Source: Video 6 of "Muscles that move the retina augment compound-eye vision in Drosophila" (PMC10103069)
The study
The authors examine the muscles attached near the fly retina, track retinal position in head-fixed flies, and test how it relates to visual stimuli, visual neurons and behaviour.

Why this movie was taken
It belongs to the visual-motion experiments, here with a flying fly; a companion movie shows a non-flying one. An adult fly is tethered to a pin, head glued to thorax, inside a panoramic LED display. Cameras image the deep pseudopupil, a bright virtual image of the photoreceptors used to read out retinal position, in near-infrared light (780 or 850 nm) that the fly cannot see. Top left: close-up of one eye, blue dot (right eye). Top right: the other, orange dot (left eye). Dots appear to be the tracked pseudopupil centre. Centre: stimulus icon (stripes or plain grey; the grey is not explained) above small views of both eyes. Below: traces of left-eye position (orange), right-eye position (blue) and left-minus-right wingbeat amplitude (L-R WBA, white), a measure of steering. Scale bars: about 5°, 1 s, 1 au. Playback is 4x speed; no clock. Genotype, grating speed and trace sign are not stated for this movie.

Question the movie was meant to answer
What do the two retinas and the wing steering do, if anything, when the panorama moves or does not move?

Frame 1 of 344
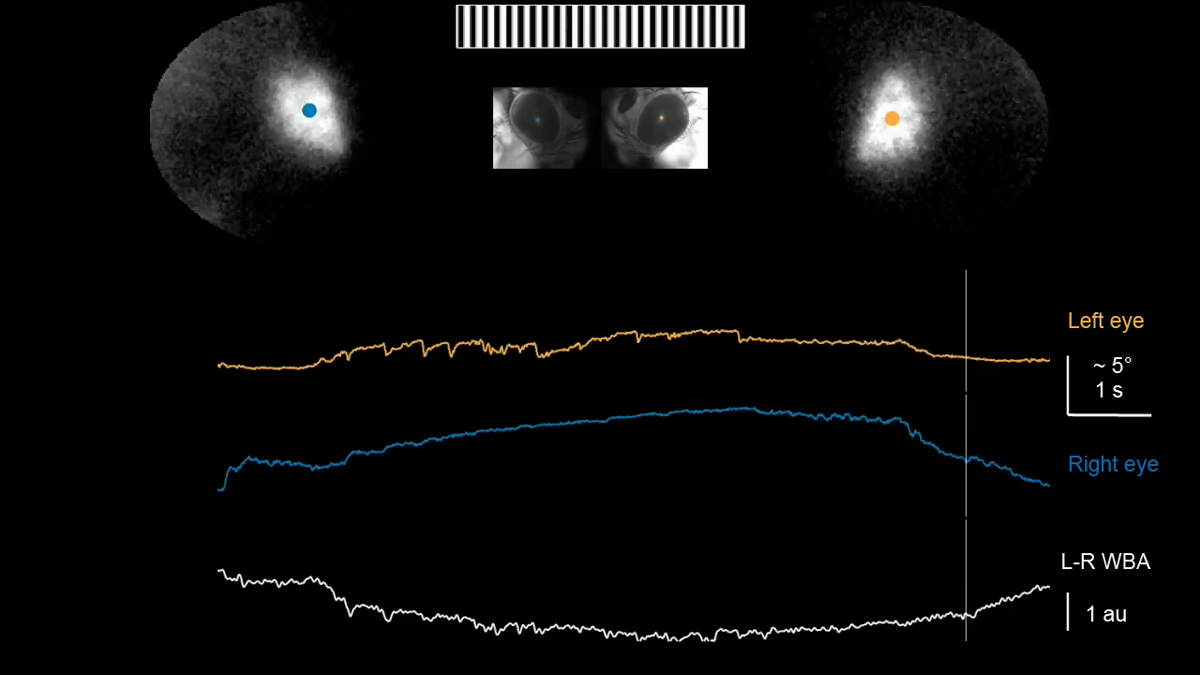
Each compound eye of *Drosophila* has lenses fixed in the head cuticle, but the retina beneath can be pulled by small muscles. Shifting the photoreceptor tips under the lenses turns their lines of sight, so a fly with a glued head can still redirect its gaze. The deep pseudopupil, the merged virtual image of photoreceptors from neighbouring ommatidia, reports that movement in each eye. In other work, T4/T5 neurons compute local motion and lobula plate neurons pool it to drive optomotor steering by the wings. The experiment asks whether panoramic motion engages the retinas along with the wings.

The fly is flying and both pseudopupils are compact and trackable. The icon shows stripes, but one frame cannot show whether they move. The plotted record, about 10 s long, shows both retinas drifting the same way on the traces by several degrees, while wingbeat difference shifts to a new level; all three later head back. The left retina's slow drift is broken by abrupt reversals, resembling the slow tracking and fast resets of optokinetic nystagmus, whereas the right drifts more smoothly. The vertical line probably marks the current time, with both retinas partway through their return. Shared visual drive is plausible, but linked motor commands could also produce this.

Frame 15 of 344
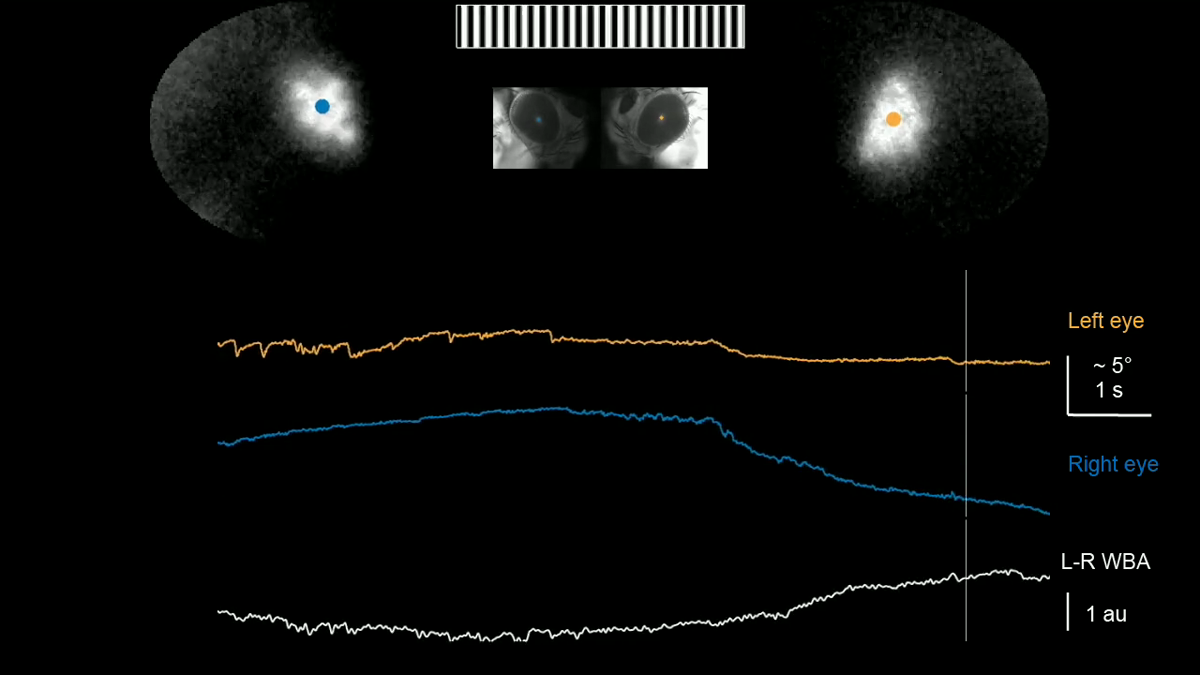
The right retina keeps sliding while the left almost stops, so the two eyes are now responding unequally to the same drifting grating. Over about 2.3 s the right pseudopupil moves toward the midline, about 3.5° on the trace, quickly at first and then more slowly. The left shifts less than 1°, including a tiny step near the end, with none of its earlier repeated resets. Left-minus-right wingbeat changes by about 1 au, mostly in the first second, then starts to level off.

The moving dots match the traces at the vertical line, so it marks the current time. The icon's stripes drift steadily one way, about one cycle per second. In a companion movie only the eye facing the moving half responds, which suggests that the icon shares the cameras' frontal view; the drift would then be toward the fly's right, front-to-back for the right eye. Because the lenses invert the image, photoreceptor tips moving medially swing gaze laterally (PMC8944591), so the right eye would be following the grating. It has also passed the plateau held before the earlier excursion, so "return" was too passive a word: its muscles are probably being driven. Eyes and wings could share visual input, but each eye's muscles seem to respond with different strength.

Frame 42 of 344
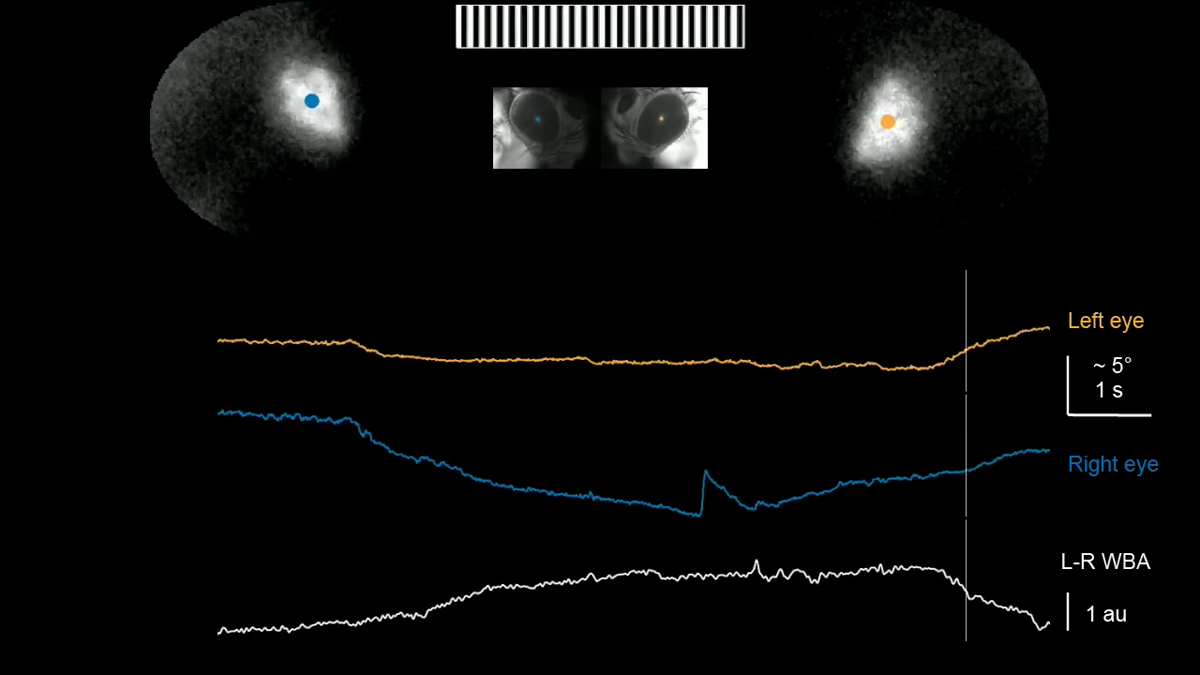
The panorama's motion drive is withdrawn and then restored in the opposite direction, and the three motor outputs handle the gap differently. While stripes are still shown, the right retina snaps back about 3.5° against its drift, then slides most of the way down again within about 0.6 s. This resembles a nystagmus-like reset, so such resets are not confined to the left eye. The left retina makes no matching jump, which argues for separate fast commands to each eye.

When grey replaces the stripes for roughly 2 s, the right retina creeps back a little over 2°, probably as muscle drive relaxes. The left barely moves, and wing steering stays near its plateau, so steering does not simply follow right-retinal position.

The returning stripes drift the other way, toward the fly's left if the icon shares the frontal camera view. The left retina moves toward the midline and the right away from it, a conjugate shift that would carry both lines of sight with the grating, while wingbeat difference falls. Because eyes and wings reverse when the grating reverses, the earlier "return" was probably a response to the previous motion rather than passive relaxation.

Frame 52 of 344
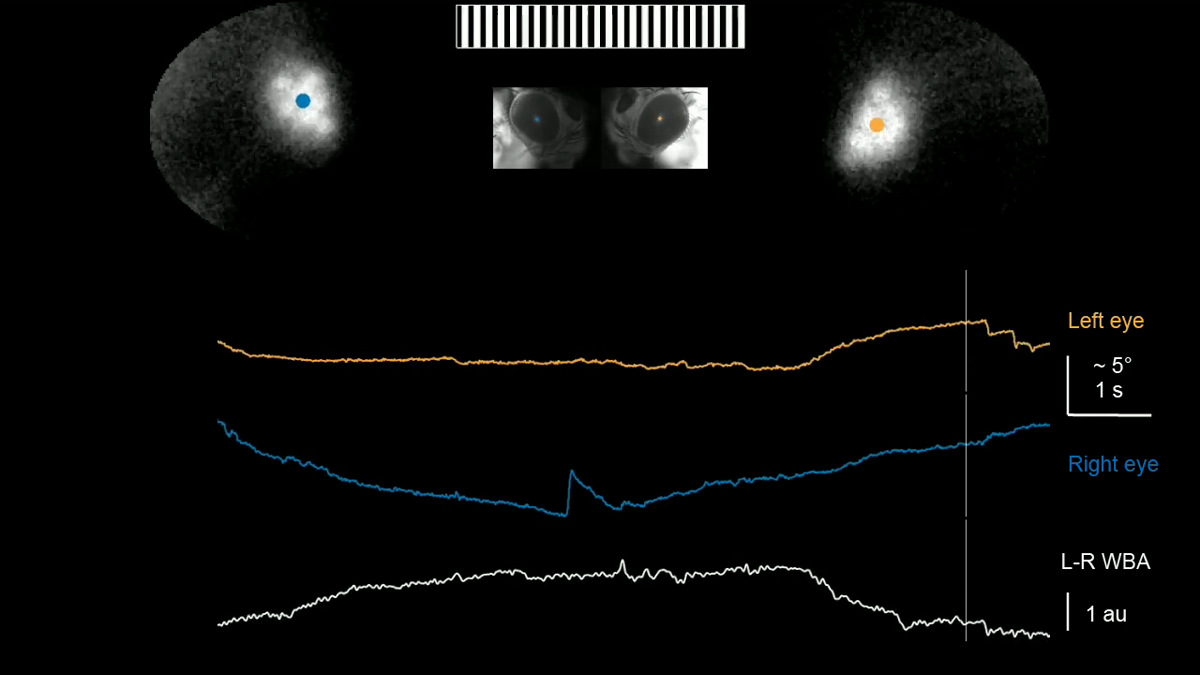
Both retinas keep tracking together while the stripes stay on, and this time their excursions nearly match. Over about 1.6 s the left pseudopupil moves about 2.4° toward the midline and the right about 2.2° away from it, so both lines of sight rotate in the same sense around the head. The left eye's weak response in the previous epoch was therefore not a fixed weakness of its muscles; its gain probably depends on motion direction or starting position.

The wings and eyes differ in timing. Wingbeat difference falls by about 0.7 au within the first 0.9 s and then holds, while both retinas slow but keep creeping. One guess is that steering reaches a steady turning command while sustained muscle drive keeps shifting the retinas, perhaps against growing elastic resistance.

Just past the current-time line, the left trace reverses in abrupt steps while the right continues drifting, so another one-eyed reset is imminent.

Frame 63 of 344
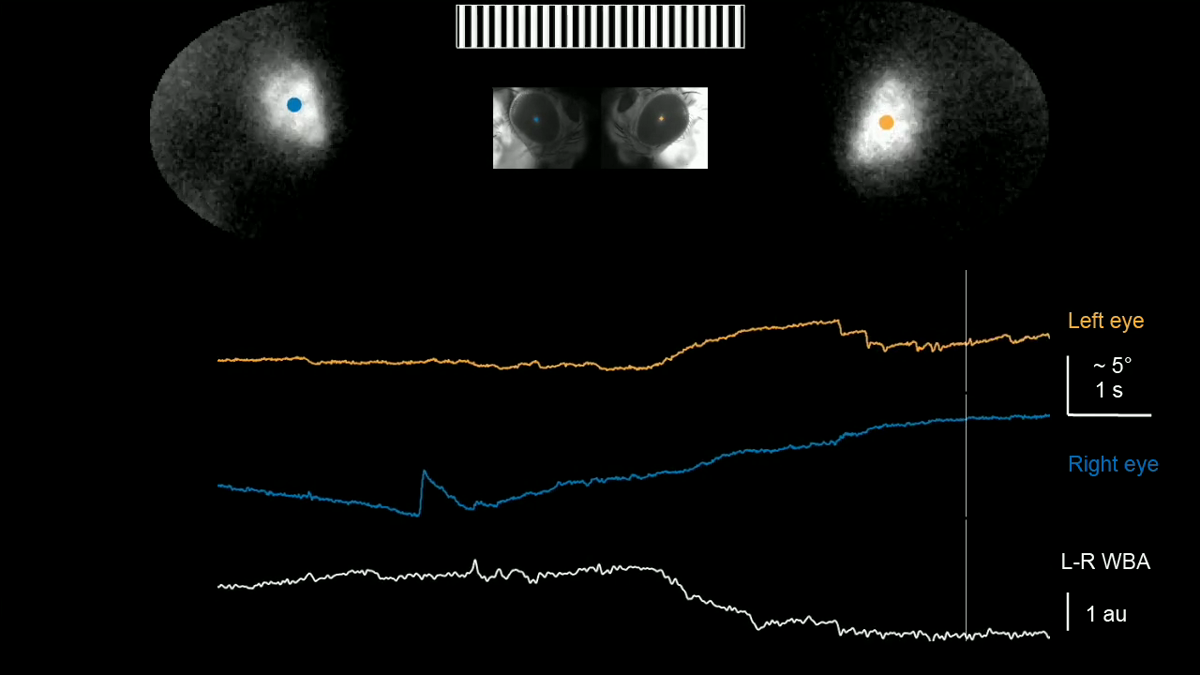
The left retina makes the predicted reset while the right keeps tracking, so the eyes briefly stop moving as a conjugate pair. The left pseudopupil jumps away from the midline in two abrupts steps of about 1° each, a third of a second apart, then hovers with a few small, brief twitches before starting to creep back. The right moves another 2° or so away from its own midline, then flattens. Both lines of sight have therefore rotated in opposite senses, undoing much of the left eye's tracking.

The first left step coincides with a drop of about 0.3 au in wingbeat difference and the start of slightly faster right-eye drift, both in the ongoing tracking direction. The steering plateau noted earlier was thus only temporary. One coincidence proves little, but a fast motor event may reach wings and both eyes with different signs, rather than a command confined to the left eye. The right's slowing could reflect elastic load on its muscles or a range limit.

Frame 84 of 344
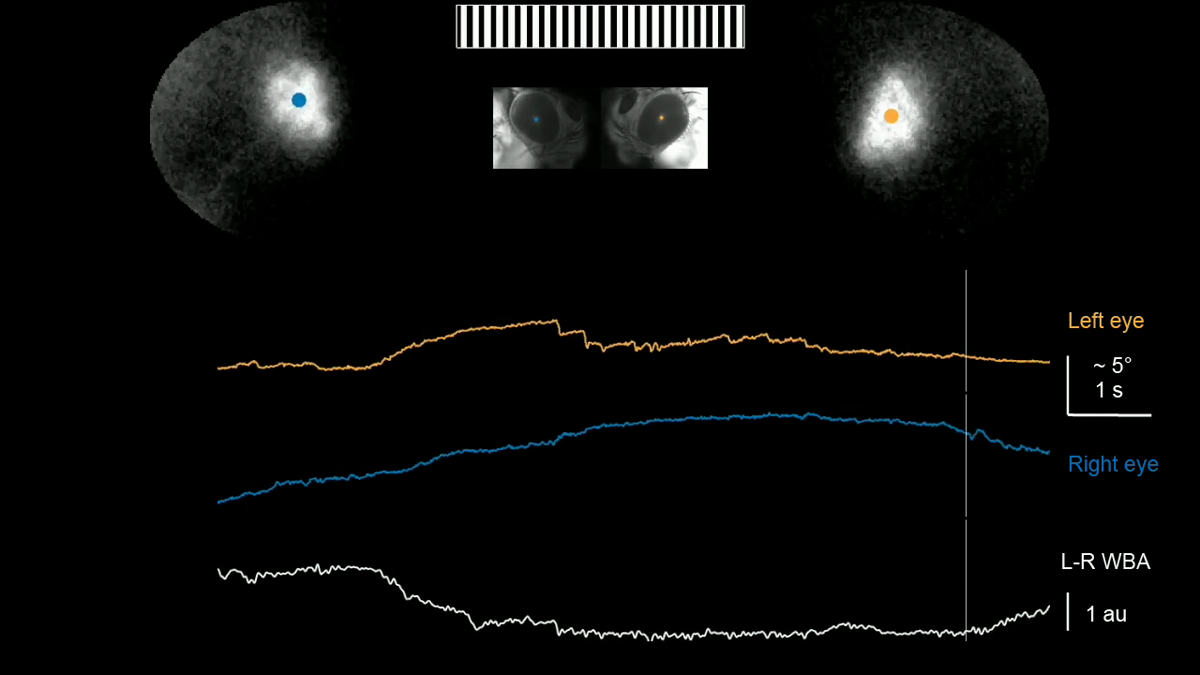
With the stripes gone, both retinas ease back from where tracking had carried them, while the wings keep steering. The left retina first creeps about 0.8° farther toward the midline, with two small resets on the way, then slips back about 1.5° around the switch to grey and settles still about 1° short of its earlier baseline. The right plateaus, then creeps only about 0.9° toward the midline over nearly 2 s. In the previous grey it crept the other way, so it retreats from either extreme, which fits muscle drive falling and letting elastic tissue recoil. That is not automatic: a non-flying fly in a companion movie holds its retinas almost still in grey, so the falling drive may belong to flight. Wingbeat difference stays displaced apart from a brief partial rise, so the steering command probably outlasts the motion.

Both pseudopupils also shift upward by about as much as sideways, so the retinas move obliquely.

The stripes have just returned, drifting in the original direction. Past the time line, the right retina moves about 1.5° toward the midline, the left only 0.5°, and wingbeat difference rises about 0.6 au. This repeats the earlier asymmetry, supporting direction-dependent gain, although the left retina starts only about 1° from its baseline, which could also limit it.

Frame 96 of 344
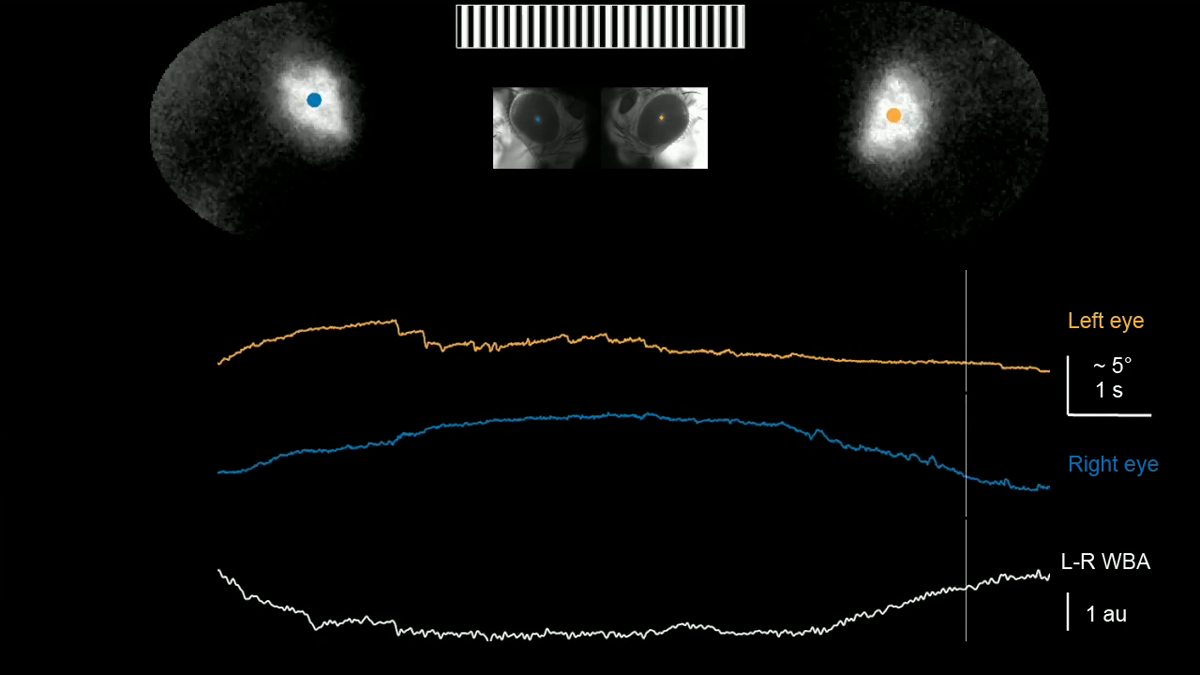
The right retina and the wings are again being driven together while the left retina barely takes part, so the one-eyed response to this motion epoch repeats. Over about 1.9 s of stripes the right pseudopupil moves almost 4° toward the midline, while the left moves only about 0.6° away from it. The sense is still conjugate, but the gain is very unequal. Just past the time line the left takes a small step farther the same way, so it is probably not at a hard mechanical stop.

Two brief reversals of under 1° interrupt the right retina's drift, with no clear match in the left eye. They may be weak versions of the large reset seen earlier, with separate fast commands to each eye.

Wingbeat difference rises about 1.2 au, more gradually than in the earlier similar epoch. Its climb seems to begin a few tenths of a second after the right retina speeds up, suggesting shared visual motion drive with slower build-up in the steering pathway.

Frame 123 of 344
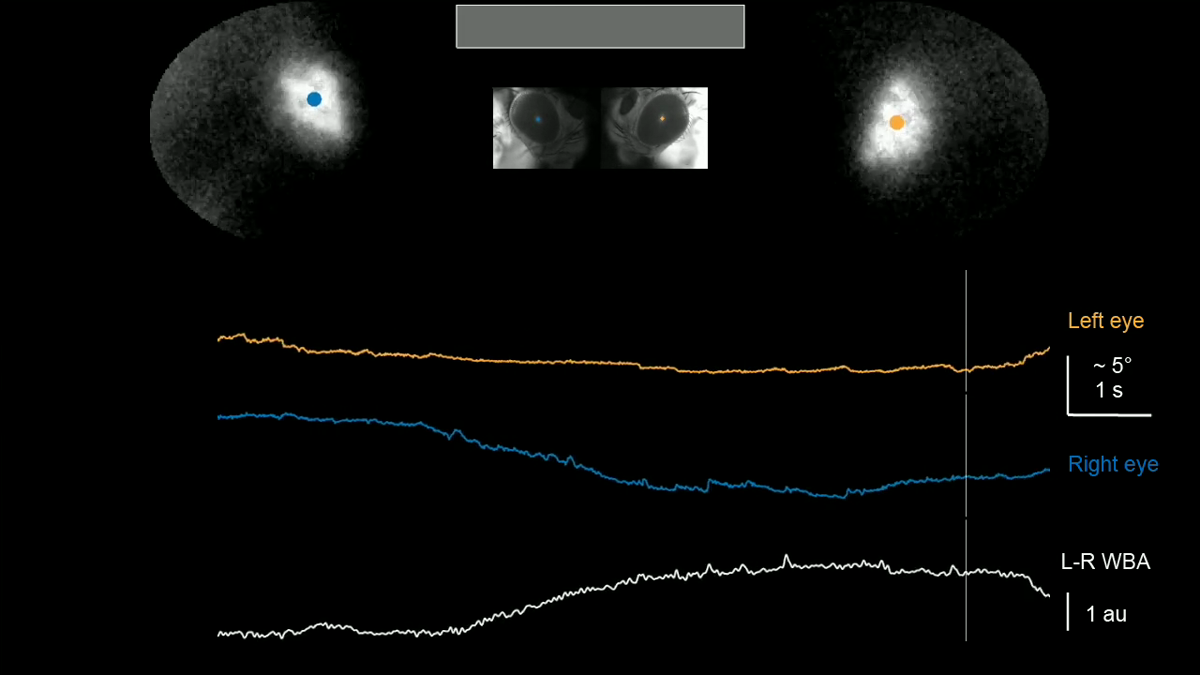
The right retina reaches the end of its tracking range for this epoch and then lets go as motion drive ends, while the wings keep holding their turn. During the stripes its pseudopupil slows after about 1° more travel toward the midline. It steps back nearly 1° and slides forward again over about 1.5 s, a small slow-fast cycle like the earlier resets, perhaps limiting how far the retina is pulled. A slight wingbeat bump at that step hints at a shared command, but is barely above the ripple.

Around the switch to grey, the right retina retreats about 1.6° and levels off, again fitting relaxing muscle drive and elastic recoil. The left, after two small steps away from the midline totalling about 0.7°, shows no sustained recoil, perhaps because it lies near its resting position. Wingbeat difference climbs about 0.6 au, then loses only about 0.2 au in grey, so steering again outlasts the motion.

Past the time line, the left moves about 2° toward the midline and wingbeat difference falls, suggesting the next epoch favours the left eye.

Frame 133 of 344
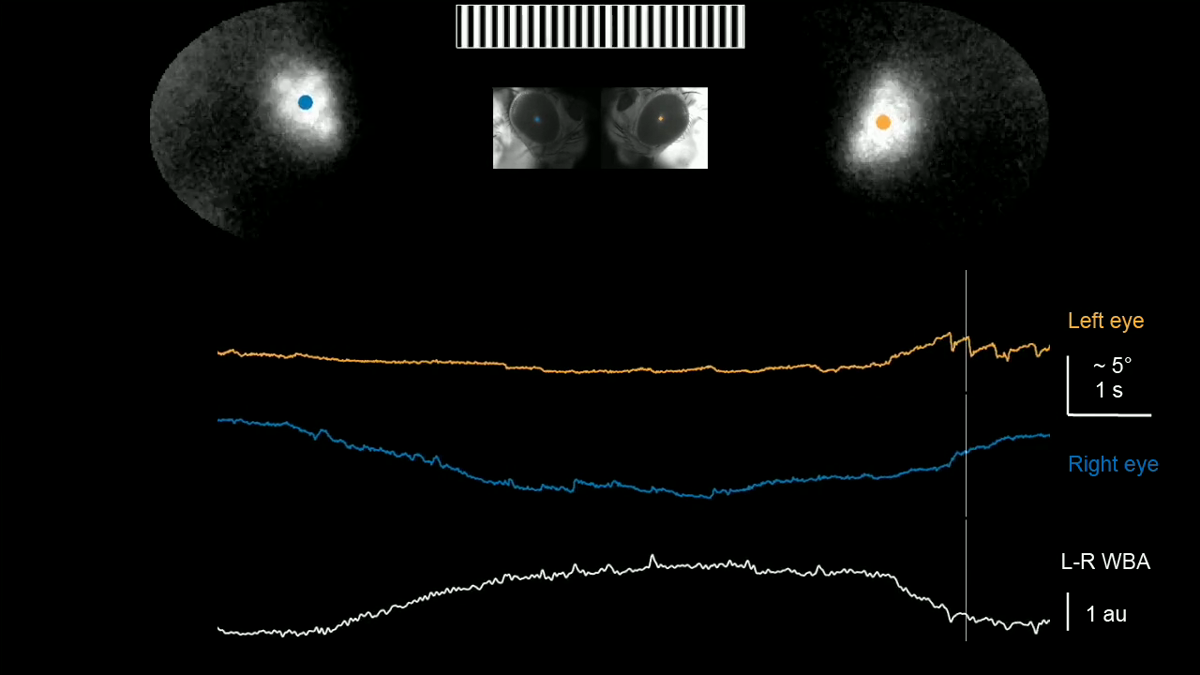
The left retina now leads as stripes replace grey and drift the other way again, supporting the idea that this motion direction favours the left eye. Its pseudopupil moves about 3° toward the midline, mostly within 0.8 s, while the right moves only about 1° away from its own midline in the same conjugate sense. Wingbeat difference begins falling at nearly the same time and drops about 1.2 au, as expected if visual motion drives both retinal muscles and steering.

The left retina then snaps back about 1° and immediately resumes tracking. At that moment the right jumps about 1° in its tracking direction and wingbeat difference dips briefly. The same three-way coincidence accompanied an earlier left reset, which weakens my argument for wholly separate fast commands: some resets probably come from a shared motor event that moves both pseudopupils outward.

Another left reset, slightly larger, follows about a quarter second later, just past the time line, without an obvious right jump, so the coupling is not obligatory.

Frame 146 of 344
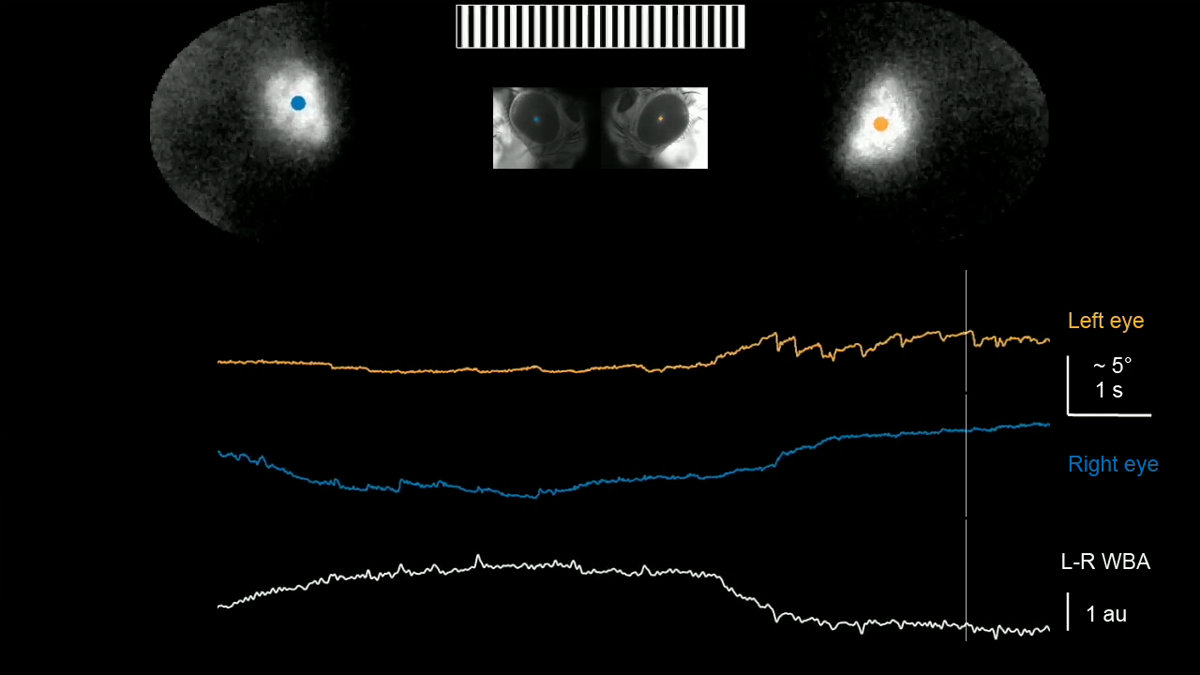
The left retina settles into a sawtooth while the right approaches a plateau, so the eyes handle the same sustained motion differently. Over about 2.1 s of stripes, the left pseudopupil slides toward the midline and flicks back five times, by about 1.2° at first and about 0.7° at the end, 0.3–0.5 s apart. Its net gain is under 1°. The steepest slides reach about 4° per second, so motion drive is still strong well into the epoch. Resets probably keep this retina within its working range, allowing slow, image-stabilizing pursuit to restart.

The right retina moves about 1.3° away from its midline in a little over half a second, then only another 0.6° or so without resetting. That fits elastic load or a range limit, though weaker drive in this direction is also possible.

Part of the right's early movement is a quick shift of about 0.7° at the second left reset; the other resets have little or no match there, so a shared outward command again looks optional. Wingbeat difference falls slightly and holds; it dips briefly with the third reset, so fast retinal and wing commands are at most occasionally linked.

